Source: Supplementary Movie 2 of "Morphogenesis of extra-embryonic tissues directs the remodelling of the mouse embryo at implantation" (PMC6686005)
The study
The authors film mouse embryos cultured outside the mother, and use reporter lines and inhibitors to study how the embryo changes shape around implantation. The trophectoderm is the outer tissue of the blastocyst: its polar part covers the epiblast, and its mural part surrounds the blastocyst cavity.

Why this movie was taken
To follow individual trophectoderm cells at the implanting stage. It shows one untreated E4.5 Cdx2-GFP transgenic embryo. Cdx2-GFP marks the trophectoderm; the yellow signal is presumably this reporter. Dots are added by tracking software: magenta for polar trophectoderm cells, cyan for mural ones. A small yellow square over one magenta dot at the right is probably a software selection mark. The bright yellow clumps low in the frame are not identified. Single panel, apparently a 3D rendering of a z-stack (1 µm steps). 38 time points, 10 min apart, about 6 h in total. No clock or scale bar is visible in the first and last frames.

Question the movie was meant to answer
How do polar and mural trophectoderm cells move, relative to each other and to the embryo, during this period?

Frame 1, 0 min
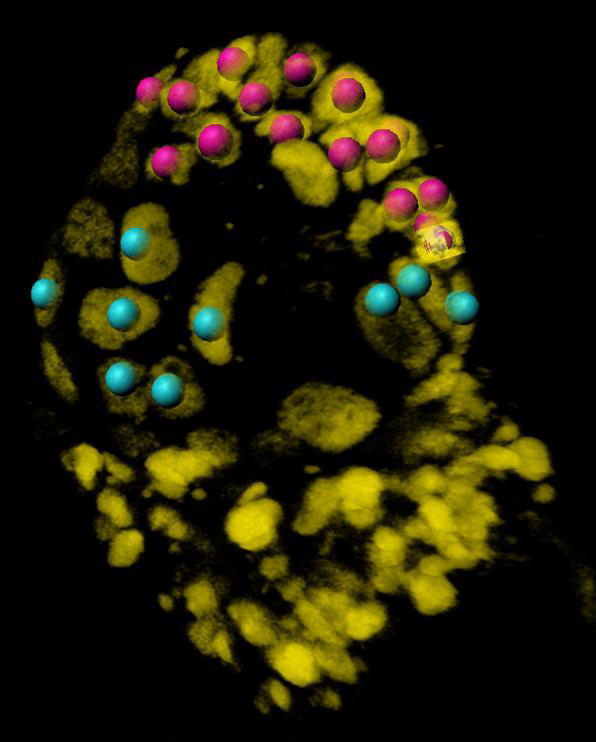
The trophectoderm is the epithelial shell of this implanting blastocyst, and it already has two distinct regions. Polar cells cap the epiblast, which carries no marker and probably lies in the dark interior beneath them; mural cells enclose the cavity. Cdx2 is a transcription factor that maintains trophectoderm identity. In other work, FGF4 from the epiblast keeps polar cells proliferating and Cdx2-positive, whereas mural cells away from that signal stop dividing, replicate DNA without mitosis and become giant cells.

The frame fits that division: about fifteen tracked polar cells have small, bright, crowded nuclei, while the nine tracked mural cells on the flanks have mostly larger, dimmer, more widely spaced ones. The curved, narrow mural nucleus could be stretched within a thin cell or simply seen edge-on. Several nuclei are untracked, so the dots sample the tissue. The bright clumps opposite the polar cap could be trophoblast or dying, autofluorescent material; I cannot tell which.

The tracks will test whether polar cells spill into the mural wall, as described for earlier blastocysts, or stay together while mural cells shift toward them. At this starting point the two populations meet at the flanks without visible mixing; a still image gives no direction of movement.

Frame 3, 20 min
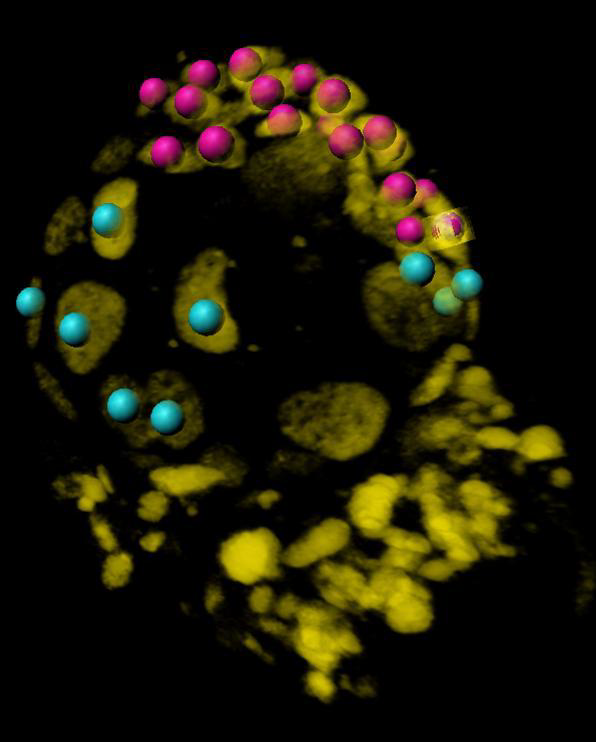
The trophectoderm keeps its regional arrangement while the mural wall shifts more than the polar cap. Most polar cells move little relative to their neighbours and stay in one crowded sheet. Mural cells on the flank with more tracked cells fan out over both intervals: the uppermost moves outward and capward, its neighbour outward, and the lower pair away from the cap. Fluid pressure stretching the cavity wall could do this, but so could a slight rotation of the embryo. On the opposite flank, mural and polar cells shift capward together and their gap narrows slightly. No polar cell enters the mural wall, but 20 min is too short to establish a flow.

Just beneath the cap, a compact, bright untracked nucleus gives way at 20 min to a broader, fainter haze. Nuclear-envelope breakdown at mitosis could release the reporter like this, but no daughters are visible, so a change in depth or overlap remains possible. An added polar dot likewise does not prove a division.

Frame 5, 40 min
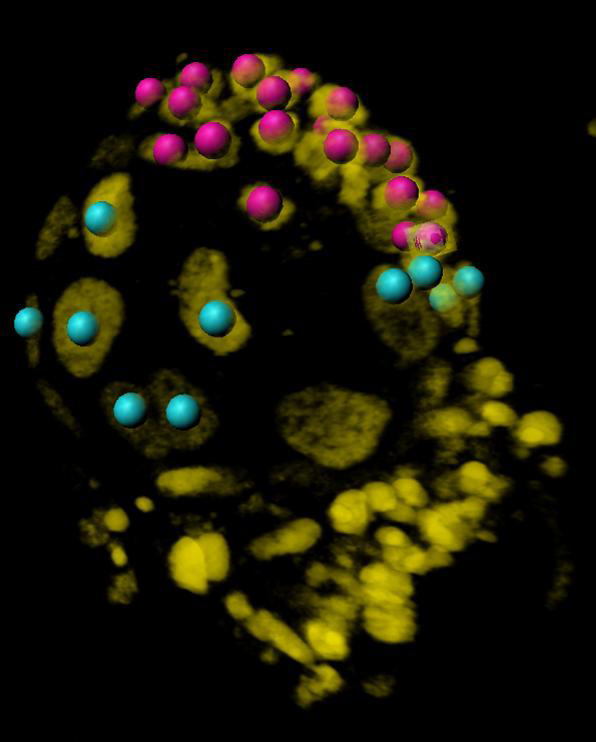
A polar trophectoderm cell has probably finished dividing. The faint haze beneath the cap, still present at 30 min, is gone by 40 min, and two compact, bright nuclei flank the place it occupied: one next to the cap, the other well separated toward the cavity and newly tracked as polar. This strengthens the earlier mitosis reading, since reporter dispersed at nuclear-envelope breakdown would be re-imported into daughter nuclei. It also fits the proliferative state known for polar cells, although the division itself falls between frames.

On the densely packed flank, polar cells edge slightly toward the mural border while mural cells nearly hold position, so the two groups press together without mixing. The extra mural dot there marks an existing large nucleus.

On the opposite flank, some dots shift within nuclei that barely move, so the earlier fanning-out was probably partly tracking scatter rather than wall stretching. The unidentified bright bodies rearrange far more than the mural nuclei, suggesting loosely attached cells or debris.

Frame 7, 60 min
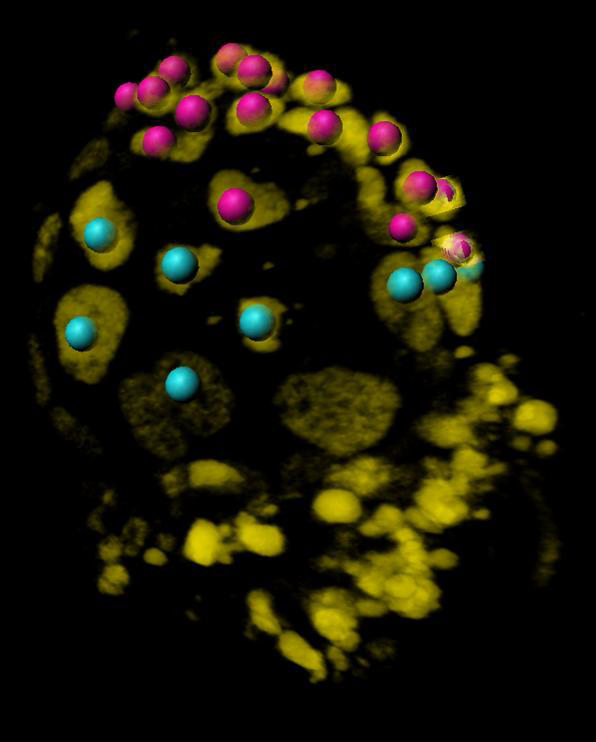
Two trophectoderm cells appear to divide, one on each side of the border. The marked polar cell, which lies against the mural group on the dense flank, is already dimmer at 40 min and by 50 min is only a diffuse haze without a dot. At 60 min two compact, bright nuclei, both now marked, lie more than a nuclear diameter apart along the wall: one beside its capward polar neighbours, the other against the mural group. Nuclear-envelope breakdown and re-formation explain this well, so polar cells cycle right up to the border, and division rather than crawling probably places the lower daughter there.

On the cavity wall, an elongated mural nucleus, intact but two-lobed at 50 min, is replaced by two smaller, compact nuclei well apart, both tracked as mural. This is probably also a division, meaning not every mural cell has left the mitotic cycle. No dispersed stage is seen, however, so two overlapping nuclei drawing apart remains possible.

The cavity-side nucleus from the earlier polar division swells steadily, as a daughter does when it decondenses chromatin and re-imports protein. The whole embryo shifts more after 50 min than before, so the reopened gap at the sparser border need not be migration; neither population clearly flows into the other.

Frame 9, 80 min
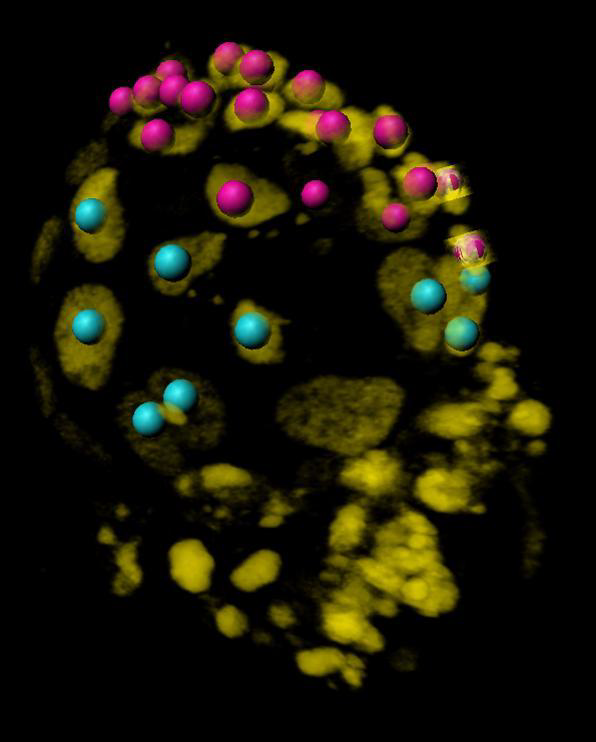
The mural cells that probably divided now look like paired daughters re-entering interphase. Both compact nuclei on the cavity wall enlarge by 80 min, the one nearer the sparser flank by about a third and the other by about a fifth, and they remain apart. That favours mitosis over two overlapping nuclei sliding apart. The cavity-side daughter of the earlier polar division has nearly stopped swelling, consistent with its nucleus having re-formed.

At the dense-flank border, the two marked polar daughters draw further apart along the wall, probably as they spread again after division. The capward one stays among polar cells; the other lies against the mural group without entering it. The mural dots there shift away from the cap more than their nuclei do.

Neither population shows a sustained flow. On the sparser flank, the uppermost mural nucleus moves back toward the cap, partly reversing its retreat, so that border oscillates by less than a nuclear diameter.

The large, faint mural nucleus gains a second dot and a small bright bar but keeps its outline, so overlapping nuclei or debris is likelier than division. The new deep polar dot has no clear nucleus. The unidentified bodies keep rearranging while the neighbouring giant nucleus holds still.

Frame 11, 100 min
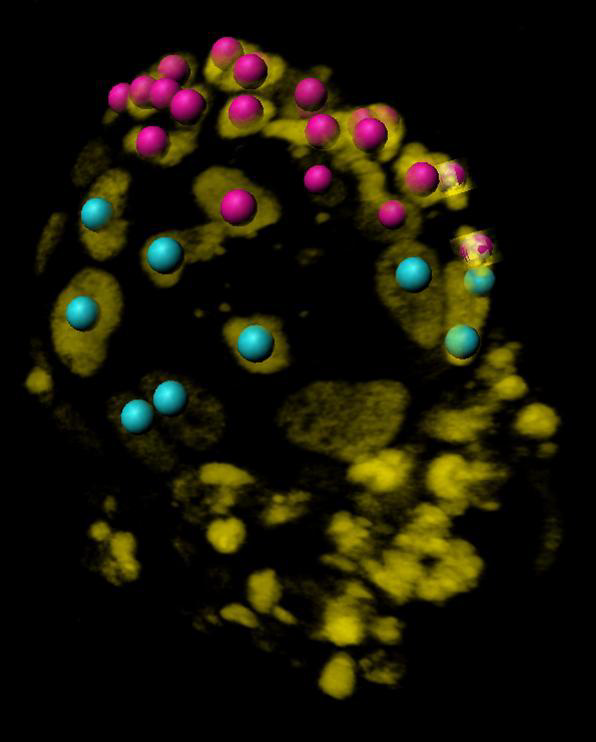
Mural trophectoderm cells move within the wall this time, but not as one stream. On the sparser flank, the large middle nucleus shifts capward with its dot over both intervals, while the uppermost nucleus stays in place. The presumed mural daughters separate further, one edging toward the cap and the other away. On the dense flank, what looked like one broad mass resolves into two nuclei; the larger slides capward until it abuts the overlying polar nucleus, while its neighbour barely moves. Local rearrangement or stretching is likelier than uniform expansion, and the polar group still does not enter the mural wall.

Within the cap, a bright polar nucleus becomes a broader, faint haze by 90 min and stays hazy at 100 min, possibly beginning mitosis. No daughters are yet visible, so a depth change remains possible.

The large, faint mural body now resembles two overlapping nuclei, and its bright bar has shifted and then vanished, supporting overlap plus mobile debris rather than division.

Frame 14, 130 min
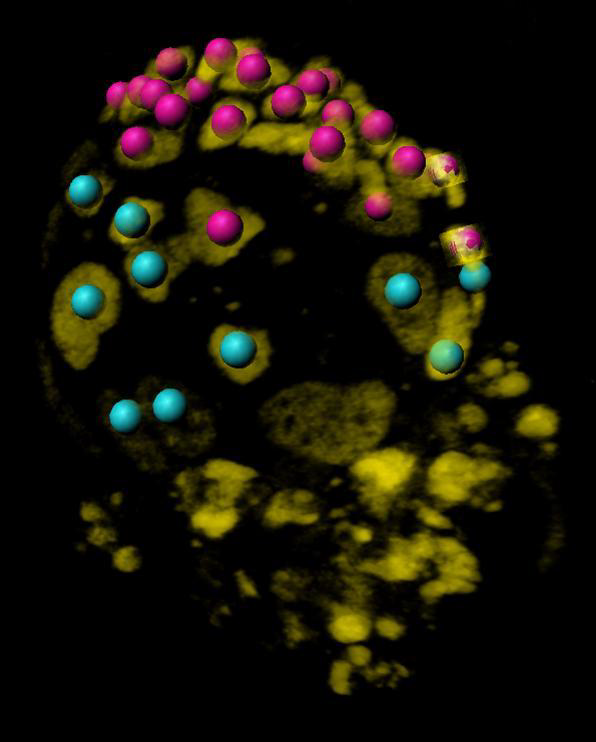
A mural trophectoderm cell divides, giving the clearest mural mitosis so far. The uppermost tracked mural nucleus on the sparser flank is intact at 100 min, but by 110 min its reporter has spread into a broad, faint haze, as expected when the nuclear envelope breaks down. The haze persists at 120 min, and by 130 min two small, compact nuclei occupy the area, both tracked as mural. This shows directly that some mural cells still cycle. The cell borders the polar cap, so it may still receive epiblast FGF4, but no signalling is visible here.

The hazy polar cell has probably divided too: compact nuclei replace its haze by 110–120 min and extra polar dots appear, though crowding hides the pair.

Many mural and polar nuclei, including the giant one, shift slightly in the same direction without an accompanying turn in the plane of view, which suggests drift or a slight roll of the whole embryo more than migration. The mural wall gains a cell by division, and no polar cell visibly enters it.

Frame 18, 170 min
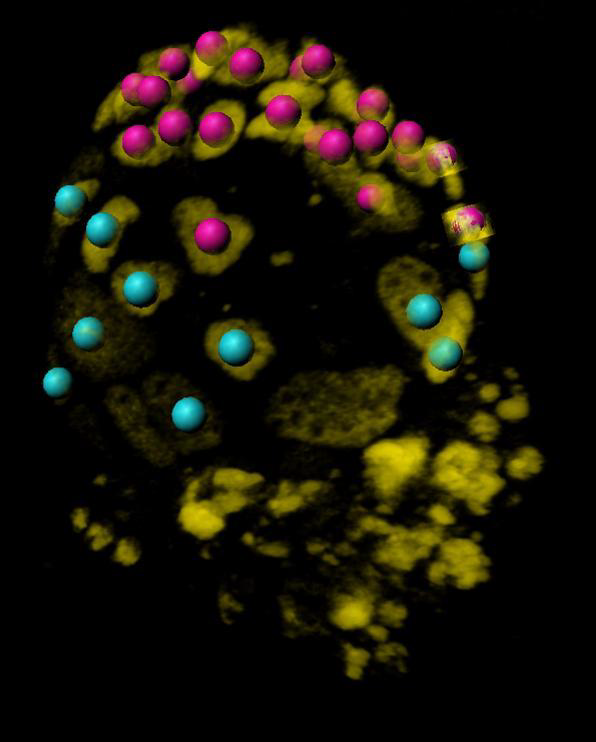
Another mural trophectoderm cell is probably entering mitosis, this time farther along the wall from the polar cap. The large middle nucleus on the sparser flank keeps a sharp outline until 150 min, then becomes a broad, faint haze by 160 min. At 170 min the haze remains and no daughters are visible. Such rapid spreading suggests nuclear-envelope breakdown, which releases Cdx2-GFP into the cytoplasm, although a change in depth is still possible. If it divides, mural cycling extends beyond the immediate cap border.

The recently formed mural nuclei nearer the cap shift outward, and one elongates along the wall, probably flattening as its cell spreads.

Several cells shift together, mainly after 150 min: the sparser-flank nuclei move away from the cap, dense-flank border cells move capward and much of the cap moves toward the sparser flank. This circular pattern fits a turn of the whole embryo by about 3°, better than mural migration or polar spillover. The border daughter of the marked polar division shares this capward shift with its mural neighbours, so it is carried rather than spreading into the wall. The faint mural pair now resolves into two nuclei, supporting the overlap reading.

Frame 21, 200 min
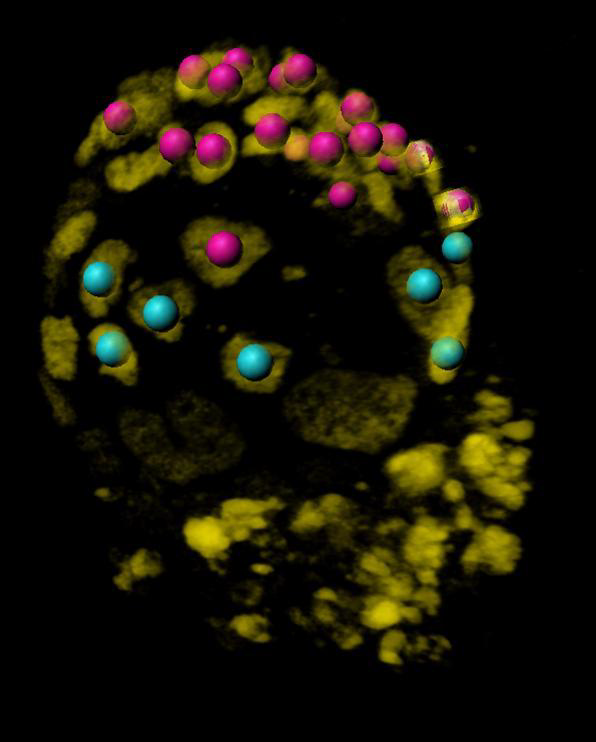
A mural trophectoderm cell well away from the polar cap completes division. Its diffuse reporter remains at 180 min, and by 190 min two compact, brighter nuclei lie apart where the haze was, as expected when daughters rebuild envelopes and re-import Cdx2-GFP. This confirms the suspected mitosis and shows mural cycling is not restricted to cells touching the cap. Residual FGF signalling or a delayed switch to endoreduplication could explain it; neither is visible here. Both daughters persist at 200 min, though the outer one, lying along the wall, has lost its dot.

Movement is modest until 190 min, then the whole embryo appears to turn: the sparser flank moves away from the cap, the giant nucleus shifts toward the dense flank, dense-flank mural and marked polar cells move capward together, and the cap shifts toward the sparser flank. Such coordinated motion fits rotation, with the polar–mural border preserved. Fewer polar dots at 200 min reflect lost tracking, since unmarked nuclei remain in the cap.

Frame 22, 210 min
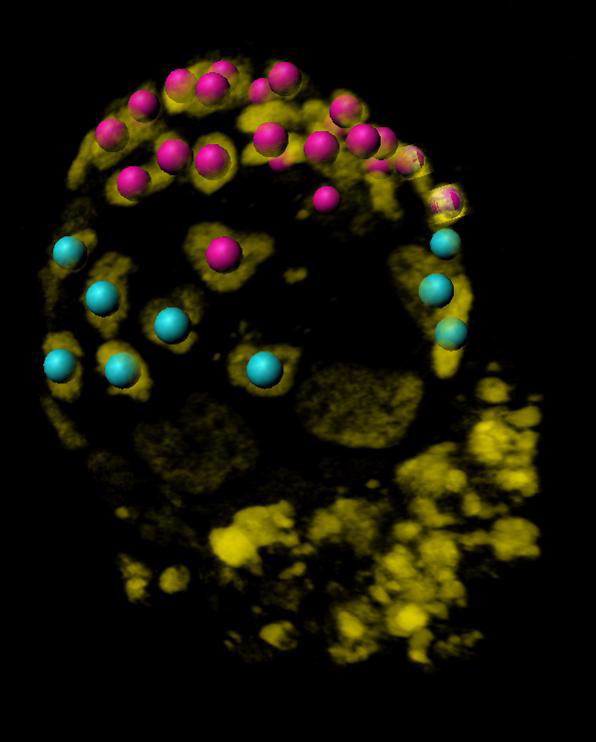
The whole embryo turns by about 4°, carrying polar and mural trophectoderm together. The polar cap slides toward the sparser flank, that flank's mural nuclei move away from the cap, the giant nuclei and unidentified bright bodies shift toward the dense flank, and the dense-flank border edges capward. Cells near the middle, such as the cavity-side polar daughter, barely move, and displacement grows with distance from there. That is the signature of rotation in culture, perhaps from drifting or weak attachment, not of cells crawling along the wall.

The bright bodies largely share this turn, though smaller pieces still rearrange among themselves.

Within the turning shell, both recent mural daughters persist, and the order of polar and mural cells is kept at both borders. No new division is evident. The extra dots, including one on the outer daughter, mark nuclei already present at 200 min.

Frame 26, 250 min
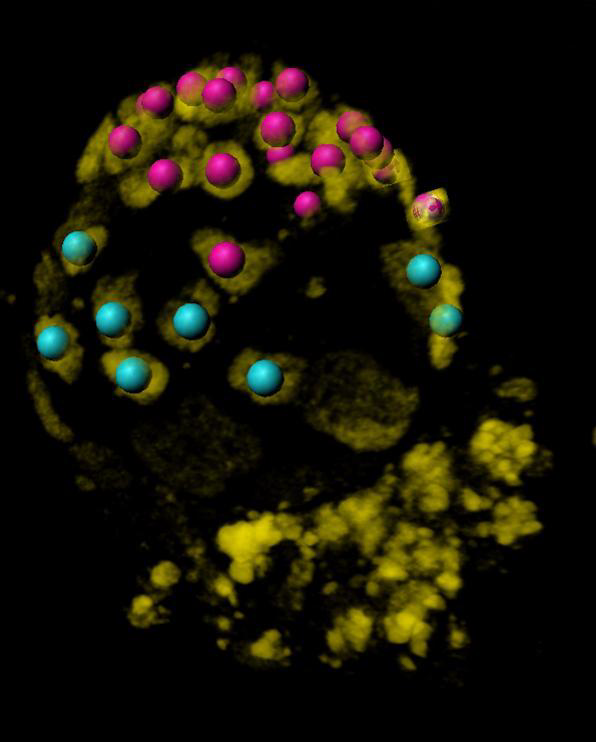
The polar cap appears to draw in slightly, which is new: earlier turns carried both of its edges the same way, whereas almost no turn occurs now. The cap narrows by roughly 7%: polar cells at the sparser edge shift gradually toward its centre, while the two marked daughters at the dense edge move to meet them. Shrinking cell surfaces or tighter packing within the polar epithelium could do this; in other work, polar trophectoderm becomes tall, contractile and finally constricts apically after implantation begins (PMC7816124). A roll about the embryo's long axis could also narrow its profile, and one deep polar dot does move opposite to cells nearer the viewer.

On the sparser flank, the outermost mural nucleus and the thin one beyond it shift capward, mainly before 230 min, while the mural cell inside them moves away from the cap. The wall therefore does not flow as one sheet.

Within the cap, a broad, bright nucleus gives way to a rounder one by 240 min, without visible daughters; rounding and overlap both fit. At the dense border, a mural dot is lost, but a short stub of signal remains just below the marked polar daughter, probably the thin, edge-on nucleus it marked, so this is not evidence of cell loss.

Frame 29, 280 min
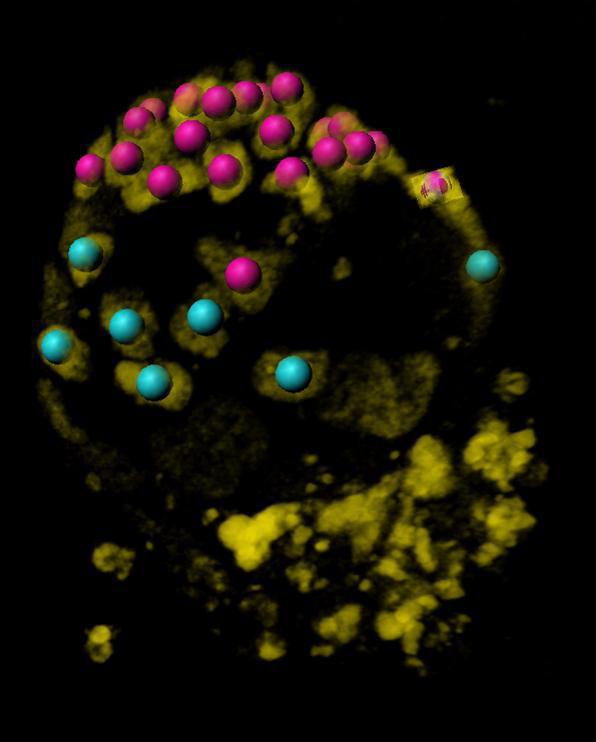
Two mural trophectoderm cells on the dense flank lose their nuclear reporter together, probably by entering mitosis. The broad nucleus and the bright elongated one are both distinct at 250 min; by 260 min only a faint band along the wall and a very weak haze inward of it remain, and they persist to 280 min. The abruptness resembles the earlier envelope breakdowns, and neighbouring nuclei shift too little in that step for a roll to hide two whole nuclei. No daughters have appeared, and two neighbours entering mitosis at once would be unusual, so a change in depth is not excluded.

The visible edge of the wall moves outward until 270 min. Reporter released from nuclei would fill the cell and reveal more of its outline, so this need not mean that cavity pressure stretches the wall. Mural nuclei facing the viewer and the giant nucleus drift toward this flank while the sparser-flank edge moves little, as a slight roll would produce.

The dense-edge polar group still draws toward the cap's centre, but the marked border daughter reverses its inward shift and moves outward and capward, parting from it. A stretched nucleus trails along the wall beneath it, probably the thin mural one whose dot was lost. New dots at the cap's sparser edge mark existing nuclei, not polar divisions.

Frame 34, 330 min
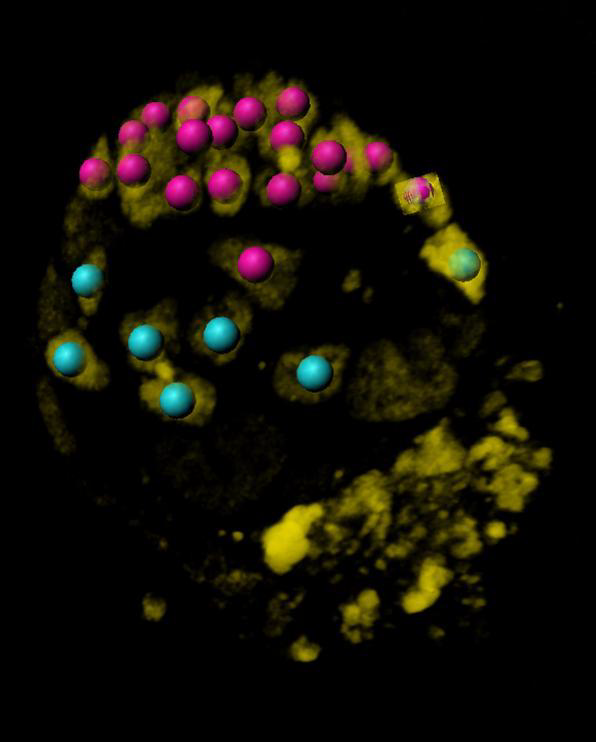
A mural trophectoderm cell on the dense flank has probably re-formed its nucleus. Its reporter stays a thin, faint band with a weak haze to 300 min, then a compact, bright nucleus appears at 310 min, slightly inward of the old outline, and enlarges by 330 min. Envelope breakdown followed by re-import of Cdx2-GFP would do this, which strengthens the mitosis reading for at least one of the two faded nuclei. No separate sister is visible. The short bright piece beside the marked polar cell is not a good candidate: it was already there at 290–300 min as the upper part of the stretched nucleus. The haze also lasted about 50 min, longer than in earlier divisions, so a nucleus returning into view remains possible. The wall's return inward argues against sustained pressure stretching.

After 320 min the embryo turns again, by about 3°: sparser-flank mural cells move away from the cap and the giant nucleus moves toward the dense flank. The uppermost sparser-flank nucleus has become slimmer, through flattening or an edge-on view. Small bright bodies in the cap and between mural nuclei are probably debris. Polar and mural cells still do not mix.

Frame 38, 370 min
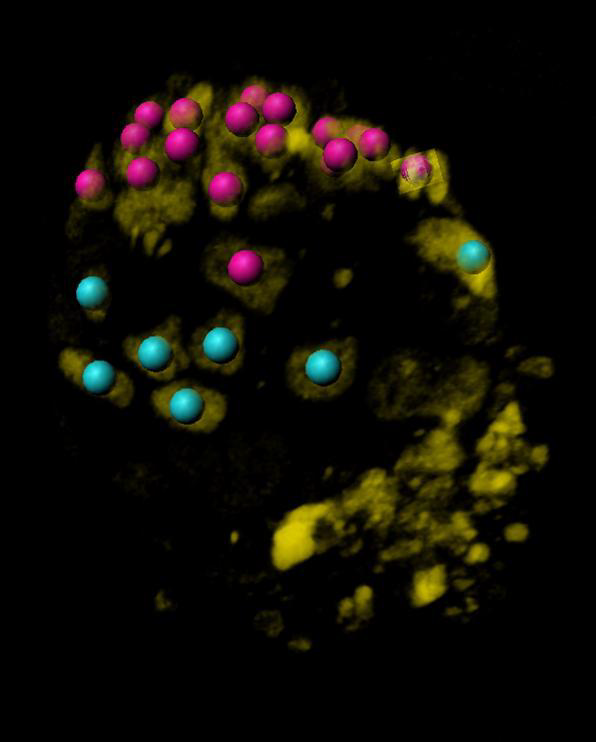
The trophectoderm again turns as a unit, by about 3–4°, and the polar and mural groups end the movie unmixed. Much of the cap shifts toward the sparser flank, that flank's mural nuclei move away from the cap, the giant nucleus moves toward the dense flank and the dense-flank border moves capward. A roll probably adds to this, since thin nuclei at the sparser edge fade and their tracked neighbour moves inward and looks longer.

On the dense flank, the re-formed mural nucleus becomes a broad, dimmer body with a narrow bright strip along the wall. Nuclear swelling beside a second nucleus would fit; the strip could be the missing sister, or the other nucleus that faded with it. The marked border daughter, born at the edge of the mural group, still lies capward of the tracked mural cells and moves capward with the turn, together with the short bright nucleus beside it.

Beneath the cap, one polar nucleus turns faint by 360 min, then compact and flattened; no daughters appear. Other lost dots leave nuclei behind.

Over six hours, divisions and whole-embryo rotation are clearer than any sustained flow, though rotation could mask slow migration.

